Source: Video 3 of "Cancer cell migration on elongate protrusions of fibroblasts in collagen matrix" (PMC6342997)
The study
The authors co-culture human cancer cell lines with human fibroblasts, on flat dishes and inside collagen gel, and film the cells to study how the two cell types interact and how cancer cells invade a three-dimensional matrix.

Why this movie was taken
It is part of the basic description of a new invasion assay, using untreated cells. Panc-1 pancreatic cancer cells, labelled with GFP (green), and unlabelled WI-38 fetal lung fibroblasts (no colour, seen only in phase contrast) were grown together for 20 h into a mixed spheroid, which was then embedded in collagen gel. There is one panel: a phase-contrast image with the GFP signal overlaid, for one spheroid. Yellow and white arrows mark Panc-1 cells the authors follow. Filming began about 20 h after embedding, with one image every 30 min; the printed clock counts from the start of filming and runs from 0h00m to 16h30m. The scale bar is probably 50 µm, as in the matching figure.

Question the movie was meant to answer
How do the cancer cells and the fibroblasts of a mixed spheroid behave in the surrounding collagen gel over time, and where do the cancer cells go, if anywhere?

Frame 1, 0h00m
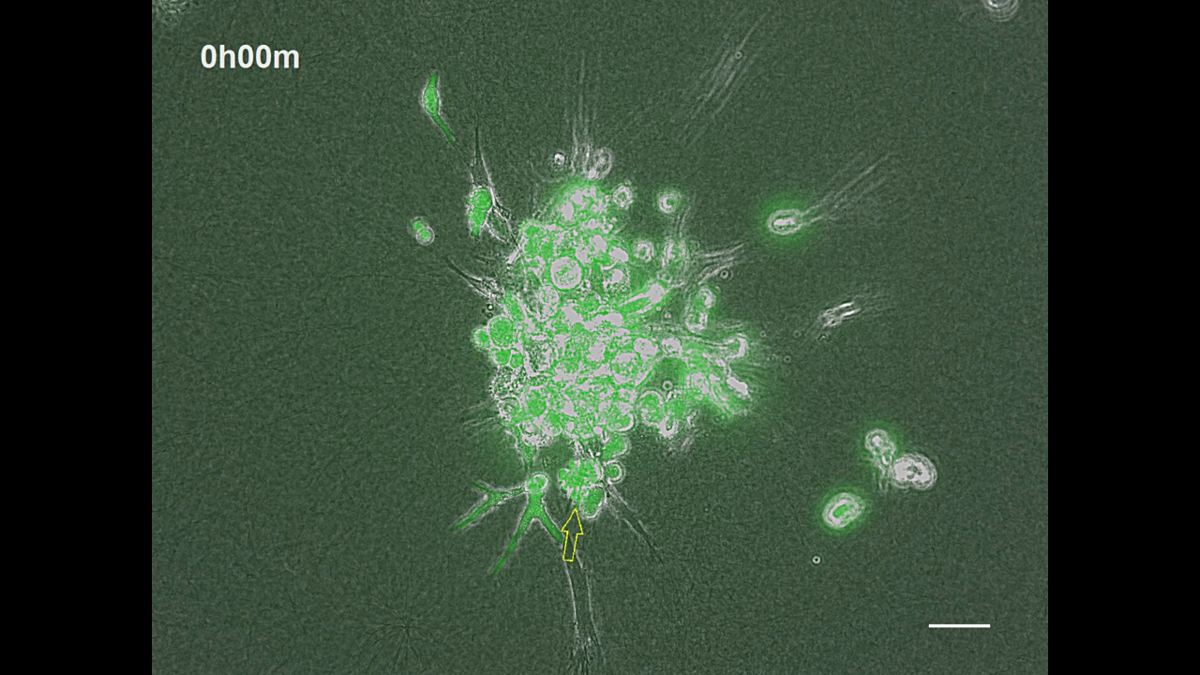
This mixed spheroid pairs two cell types with different ways of handling collagen. WI-38 fibroblasts are contractile mesenchymal cells; in other work, such cells grip fibrils through integrins, pull with actomyosin and cut matrix with proteases, sometimes leaving tracks that carcinoma cells follow. Panc-1 cells are epithelial in origin but partly mesenchymal, so they may stay in clusters, crawl alone or trail fibroblasts. The film asks which of these happens as the cells meet the gel.

About 20 h after embedding, invasion has already begun. GFP-positive Panc-1 cells, many of them rounded, fill much of the compact core, while thin processes without evident GFP, most likely from fibroblasts, radiate into the collagen on several sides. Some Panc-1 cells have polarised too: below the core, one or more send out thick, branched, GFP-filled protrusions, and a spindle-shaped cell lies detached beyond the upper edge. So fibroblasts are not the only elongated cells here.

The arrowed Panc-1 cells form a rounded clump at the lower margin, close to long unlabelled processes reaching outward. That contact would suit fibroblast-led invasion, but one frame cannot show who moved first, or whether outlying cells migrated there or were scattered during embedding.

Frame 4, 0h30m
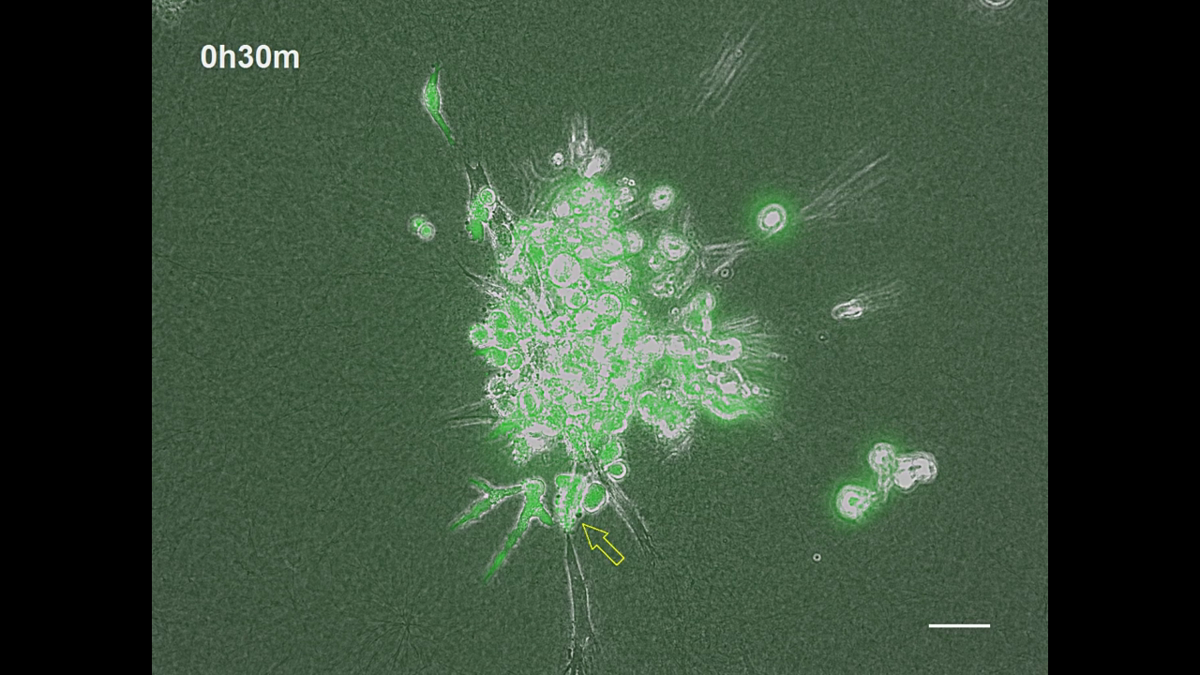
The arrowed Panc-1 cell is switching from a rounded to a polarised shape. Its lumpy, possibly blebbing surface has given way within 30 min to a body that tapers outward, its tip meeting the long unlabelled processes that run into the collagen. The GFP-filled cell beside it stays round, so the change is specific to one cell. Probably actin-driven protrusion and new adhesions are forming along the fibroblast, or along fibrils it has aligned. The contact fits guidance, but does not yet show the cell travelling.

Elsewhere protrusions are probing rather than advancing steadily. The branched Panc-1 cell has shortened its arm nearest the arrowed cell while keeping its outer ones, and the process above the GFP-positive cell at the upper left flank has pulled back. A Panc-1 cell to the right has rounded up, perhaps by detaching or entering mitosis; a focus shift could exaggerate this.

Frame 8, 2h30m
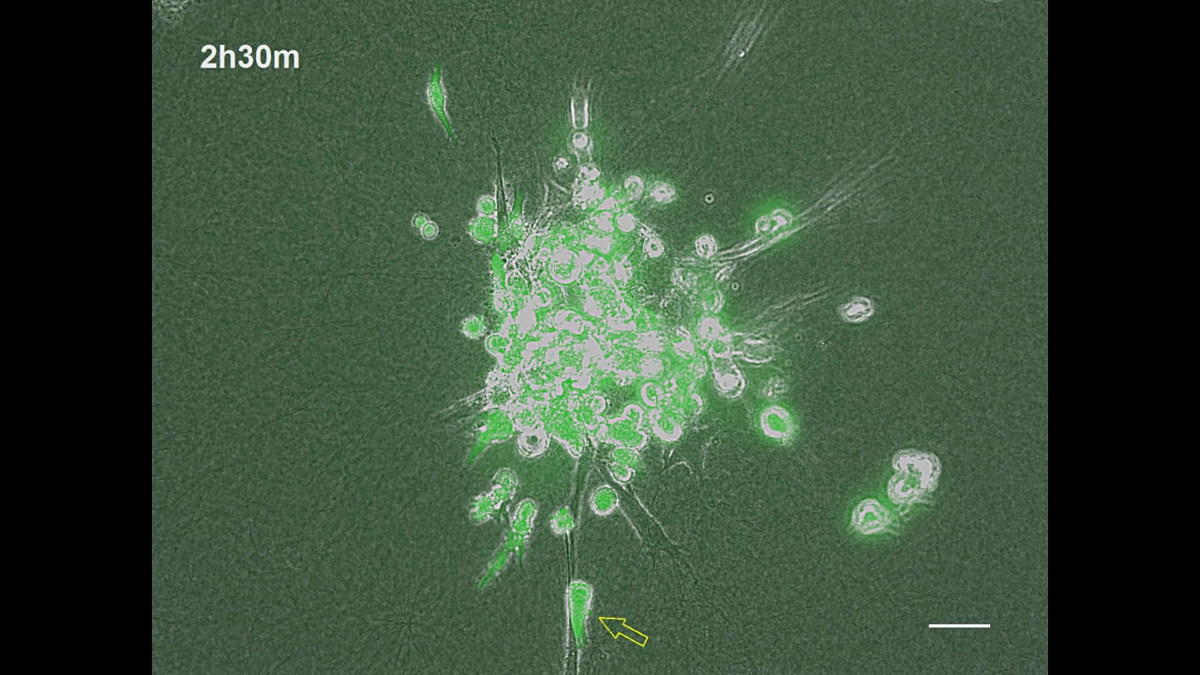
The arrowed Panc-1 cell has now left the spheroid, following a path a fibroblast had already laid. Its front extended first along the unlabelled processes; its rear then released, leaving a small rounded GFP-positive body behind, probably a former neighbour. It moved outward roughly 90 µm in 2 h, if the bar is 50 µm. Those processes were there before it set off, so the fibroblast came first on this route, whether the cell is gripping its surface or using collagen it aligned or loosened.

Contact alone seems insufficient: the round Panc-1 cell beside another process barely moved. The branched Panc-1 cells shortened their arms, and the detached spindle cell hardly travelled, so elongation without such a track has not brought comparable progress here.

On the right flank, a Panc-1 cell stretched outward, then separated and rounded up. Farther up, the rounded cell now looks paired, which fits mitosis, although an overlapping fibroblast complicates this.

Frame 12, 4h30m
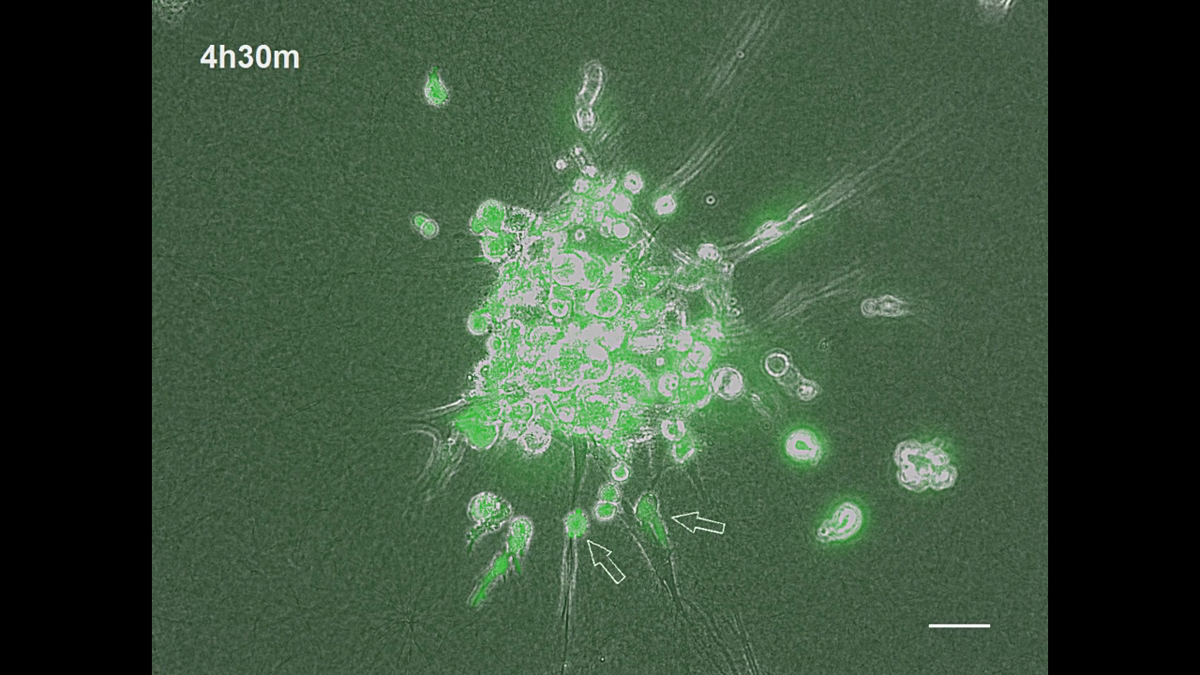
A second Panc-1 cell is now following a fibroblast out. The WI-38 cell below the spheroid pushed its fan-like front outward, and the right-hand white-arrowed Panc-1 cell came out of the margin, spread onto its flank and tapered along it, staying behind the fibroblast's tip. This supports fibroblast-led guidance, though surface adhesion and remodelled collagen remain indistinguishable. The first follower kept going at roughly 50 µm per hour and left the field by 4h00m. The other white-arrowed cell, left on that track, changed shape but hardly travelled.

The round Panc-1 cell between these routes lengthened, then became two touching round bodies, probably a division. Its earlier immobility may therefore reflect mitotic rounding, so it is weak evidence that contact is insufficient.

Panc-1 cells off tracks keep switching shape: two to the right elongated and then rounded up with modest displacement, and the detached spindle cell shortened in place. Probably their protrusions lack lasting traction or a persistent direction.

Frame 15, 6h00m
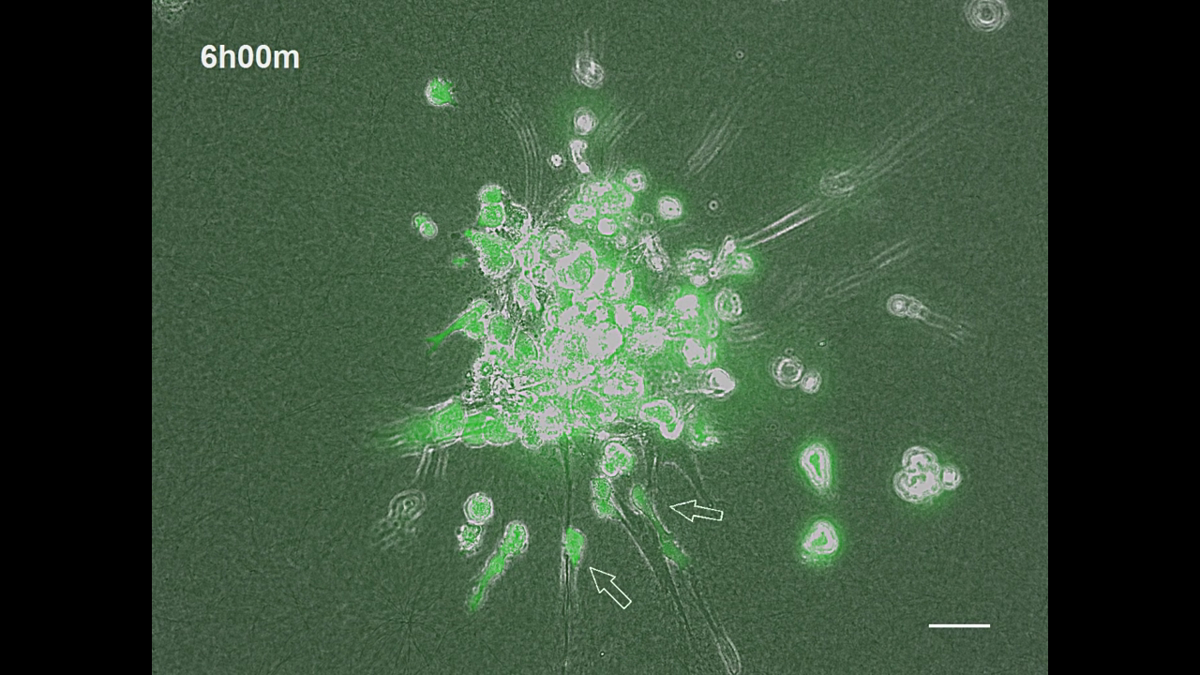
Both white-arrowed Panc-1 cells are now moving along fibroblast tracks, at different stages of the crawling cycle. The right-hand cell's front has advanced some 25 µm along the WI-38 flank, but its rear has stayed put, drawing it into two GFP-filled ends joined by a thin neck. Rear release, probably adhesion turnover and myosin contraction, may be limiting here. The left-hand cell, nearly stationary before, has elongated along its track and moved outward roughly 20 µm, well below the first follower's speed. A used track therefore remains passable, but does not set one pace.

At the lower left flank, Panc-1 cells have pushed out a broad GFP-filled front beside unlabelled processes already present at 4h30m. Several cells may be advancing together, though their boundaries are unclear. Farther up, another GFP-filled protrusion has lengthened with no obvious fibroblast ahead, so Panc-1 cells can probe independently. The branched cell off the tracks remains elongated with little net travel, again separating polarity from progress.

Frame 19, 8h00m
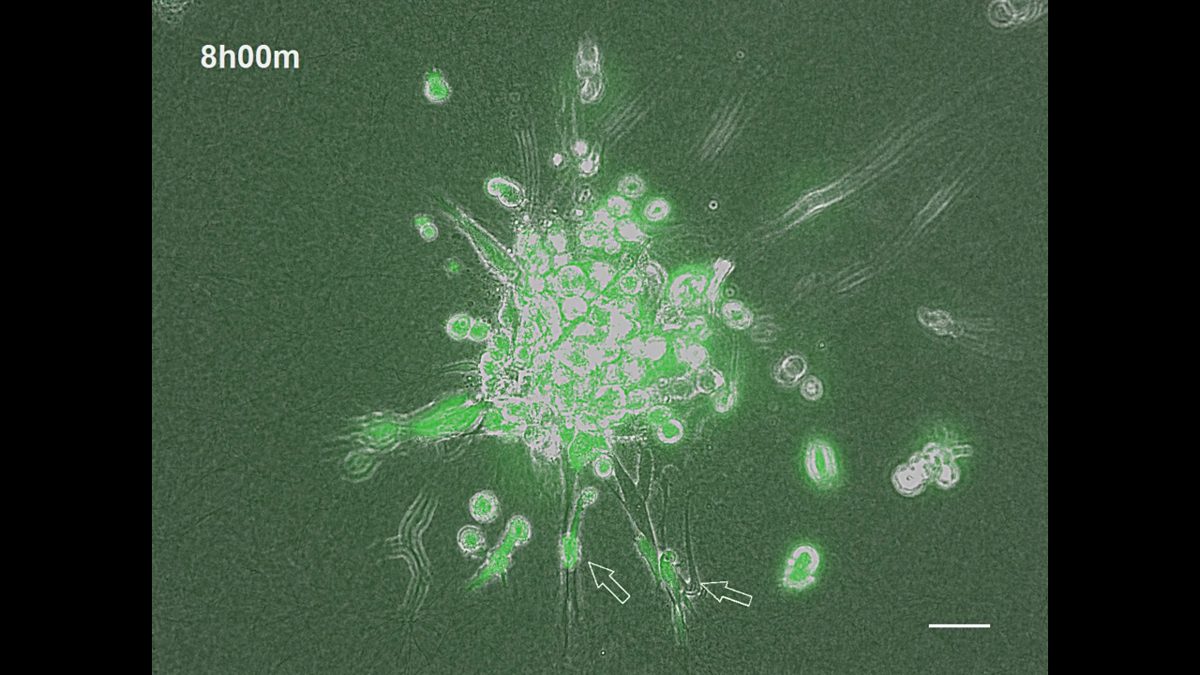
Both halves of the probable Panc-1 division have now become followers. The two touching bodies parted by 6h30m: one crawled down the right-hand track and reached the arrowed cell's flank by 8h00m, while the smaller one stretched a GFP-filled strand onto the left-hand track, touching the other arrowed cell, which hardly travelled. This fits a cell that paused at a track to divide and then resumed invasion.

The fibroblast ahead of the right-hand cell is not a fixed leader. One of its branches withdrew steadily by roughly 70 µm, probably through adhesion loss and actomyosin contraction, but a second, thin unlabelled branch stayed straight ahead of the cell, reaching roughly 50 µm beyond the GFP-filled front at 7h00m and still some 30 µm beyond it at 7h30m. The arrowed cell pulled in its rear by 6h30m and advanced slowly along that branch, not behind the retreating one, so a surviving fibroblast process is enough to explain its route; remodelled collagen is not excluded.

At the lower left, the broad front has extended and resolved into two swellings, fitting cells in file. On the left flank, the Panc-1 protrusion without an obvious leader lengthened until 7h00m, then collapsed into rounded cells: probing without lasting traction.

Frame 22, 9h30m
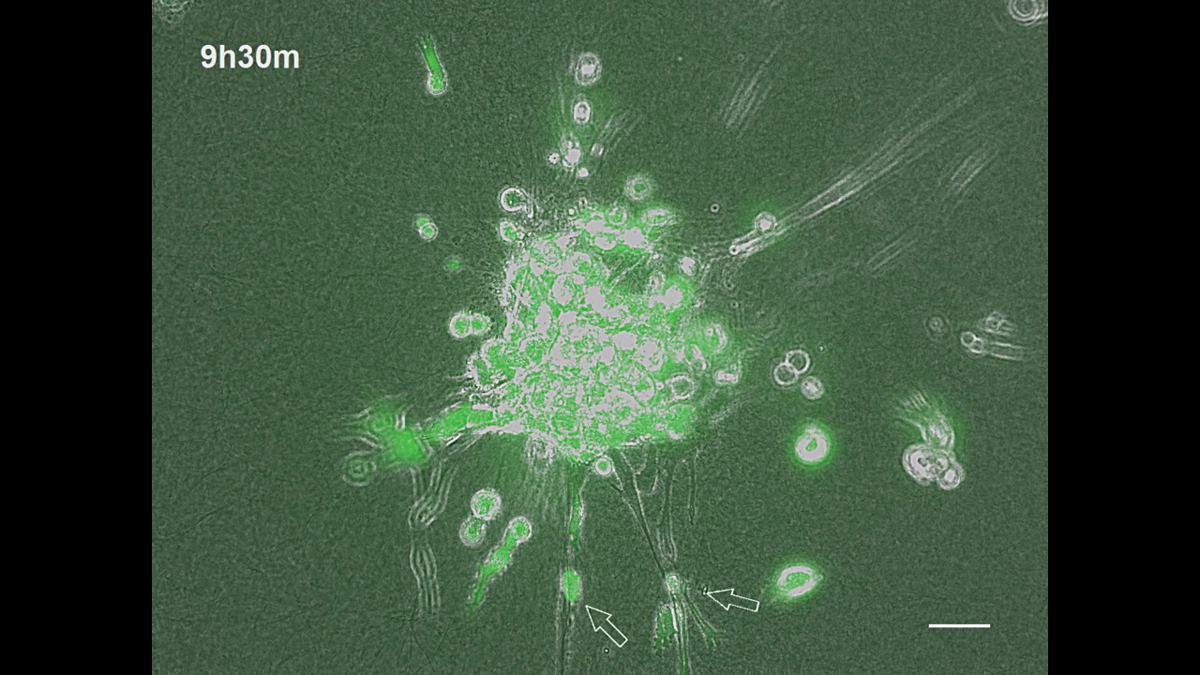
The second follower on the right-hand track has passed the arrowed Panc-1 cell, so file order along a track is not fixed. The two bunched side by side at 8h30m; the arriving cell then slid past and moved out some 40 µm, while the arrowed cell shrank to a small rounded body. That body carries a fan of fine processes which mostly contain GFP, unlike the fibroblast processes behind it, so they are Panc-1 protrusions searching the collagen rather than a new fibroblast lead. Probably it is probing in several directions without winning enough traction to move.

The left-hand cell covered roughly 30 µm, mostly in the first hour, and the small cell behind it has let go of it and stretched along the same track. Progress therefore comes in bursts.

At the upper right, a rounded body on a fibroblast process slid about 40 µm back toward the spheroid. A GFP halo surrounds it even out of focus, so it is probably a Panc-1 cell riding the process inward. Panc-1 cells at the rim reached toward it at 8h30m but had rounded by 9h00m, and the bridge then parted.

The detached upper Panc-1 cell, with no visible leader, extended an outward protrusion while its body stayed put; the GFP-filled upper-left process collapsed after 9h00m.

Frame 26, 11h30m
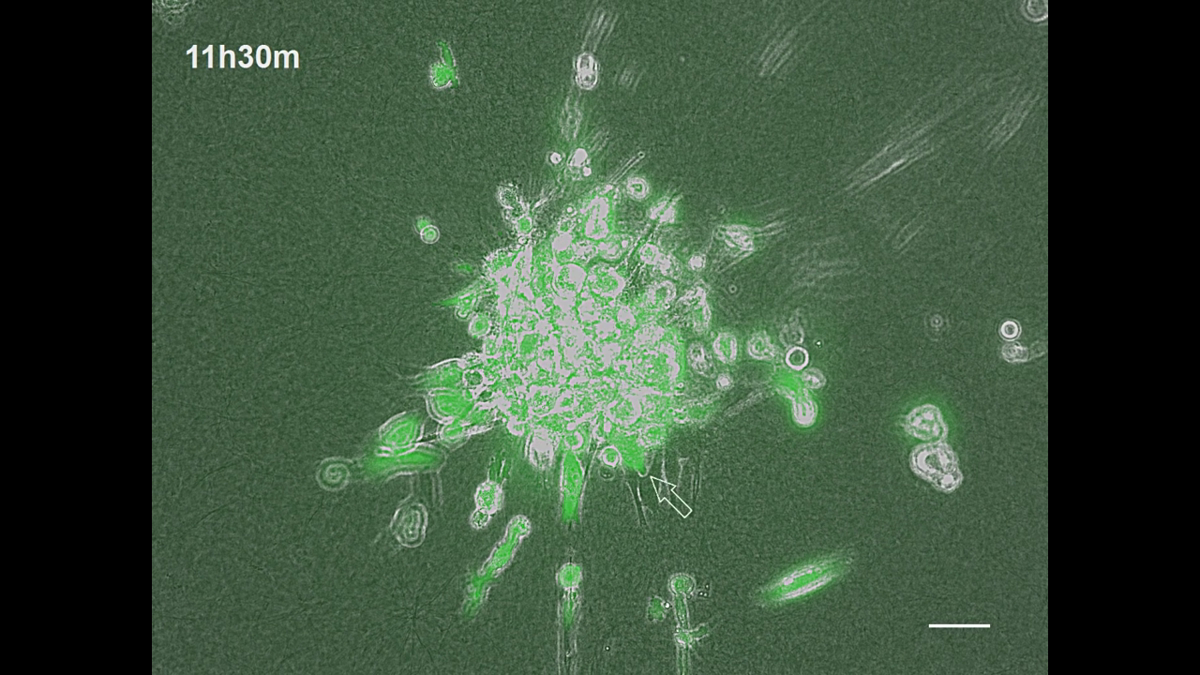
A second wave of Panc-1 cells is leaving the lower margin, while one early follower overtakes another. On the left-hand track the small trailing cell caught up with the arrowed cell by 10h00m, sent a protrusion along its side at 10h30m, squeezed past by 11h00m and by 11h30m held a GFP-filled front on the outward side. The overtaken cell has rounded and made no outward progress. A track can therefore carry two cells abreast, and the stall belongs to the cell, not to a blocked route.

Behind them, a GFP-filled cell tapered onto the same track by 11h00m; its front gained roughly 40 µm between 10h30m and 11h30m with its rear still at the spheroid. Re-use suggests that this route stays permissive, through fibroblast surface or remodelled collagen. The newly arrowed cell spread into a wedge, its tip beside unlabelled processes; it is polarising but has not left.

On the right-hand track the Panc-1 cell's side protrusion lengthened at 10h00m, then shortened by 10h30m; the GFP-filled bodies became small and irregular, and the unlabelled process reaching them from the spheroid had drawn back by 11h00m. Lost traction is likely; damage is possible.

At the lower left, a long unlabelled extension collapsed into an oval body while neighbouring Panc-1 cells resolved into separate spindles. On the right, one detached Panc-1 cell elongated in place and another crept back toward rounded neighbours.

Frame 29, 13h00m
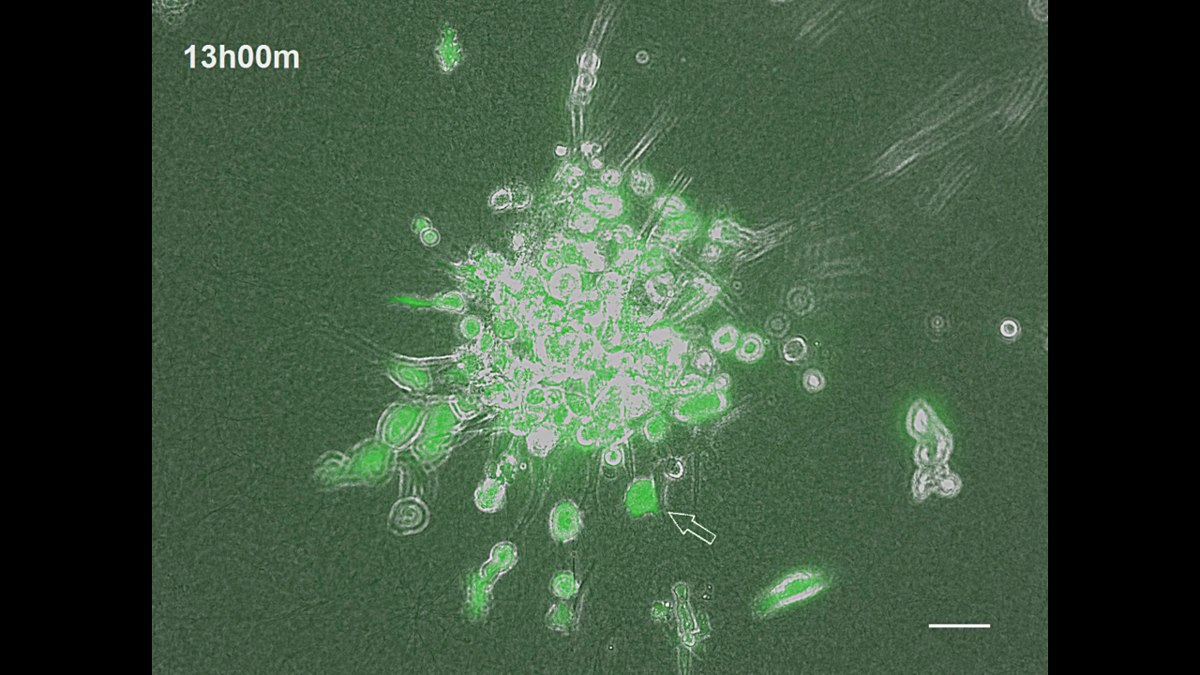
The newly arrowed Panc-1 cell has left the spheroid, completing the departure that its earlier polarisation only suggested. It cleared the margin by 12h30m and moved outward roughly 35 µm in 90 min, into ground already occupied by thin unlabelled processes, one of which still runs along its flank. This is another fibroblast-first exit, though contact and remodelled collagen remain inseparable.

On the left-hand track the second-wave cell released its rear by 12h00m, then contracted into an oval with little further gain. Farther out, the cell that had overtaken the first follower spread at 12h00m, then became compact, as the paired processes beyond it shortened and largely disappeared by 13h00m. Lost traction could explain why all three cells on this route are now stalled.

On the right, a detached Panc-1 cell travelled back roughly 75 µm, stretching between its old position and the spheroid before pulling in its rear. It ran beside an existing unlabelled process, so such tracks can probably guide movement without setting its direction.

On the left flank, a Panc-1 cell extended and kept a thin GFP-filled protrusion without advancing its body, again separating probing from migration.

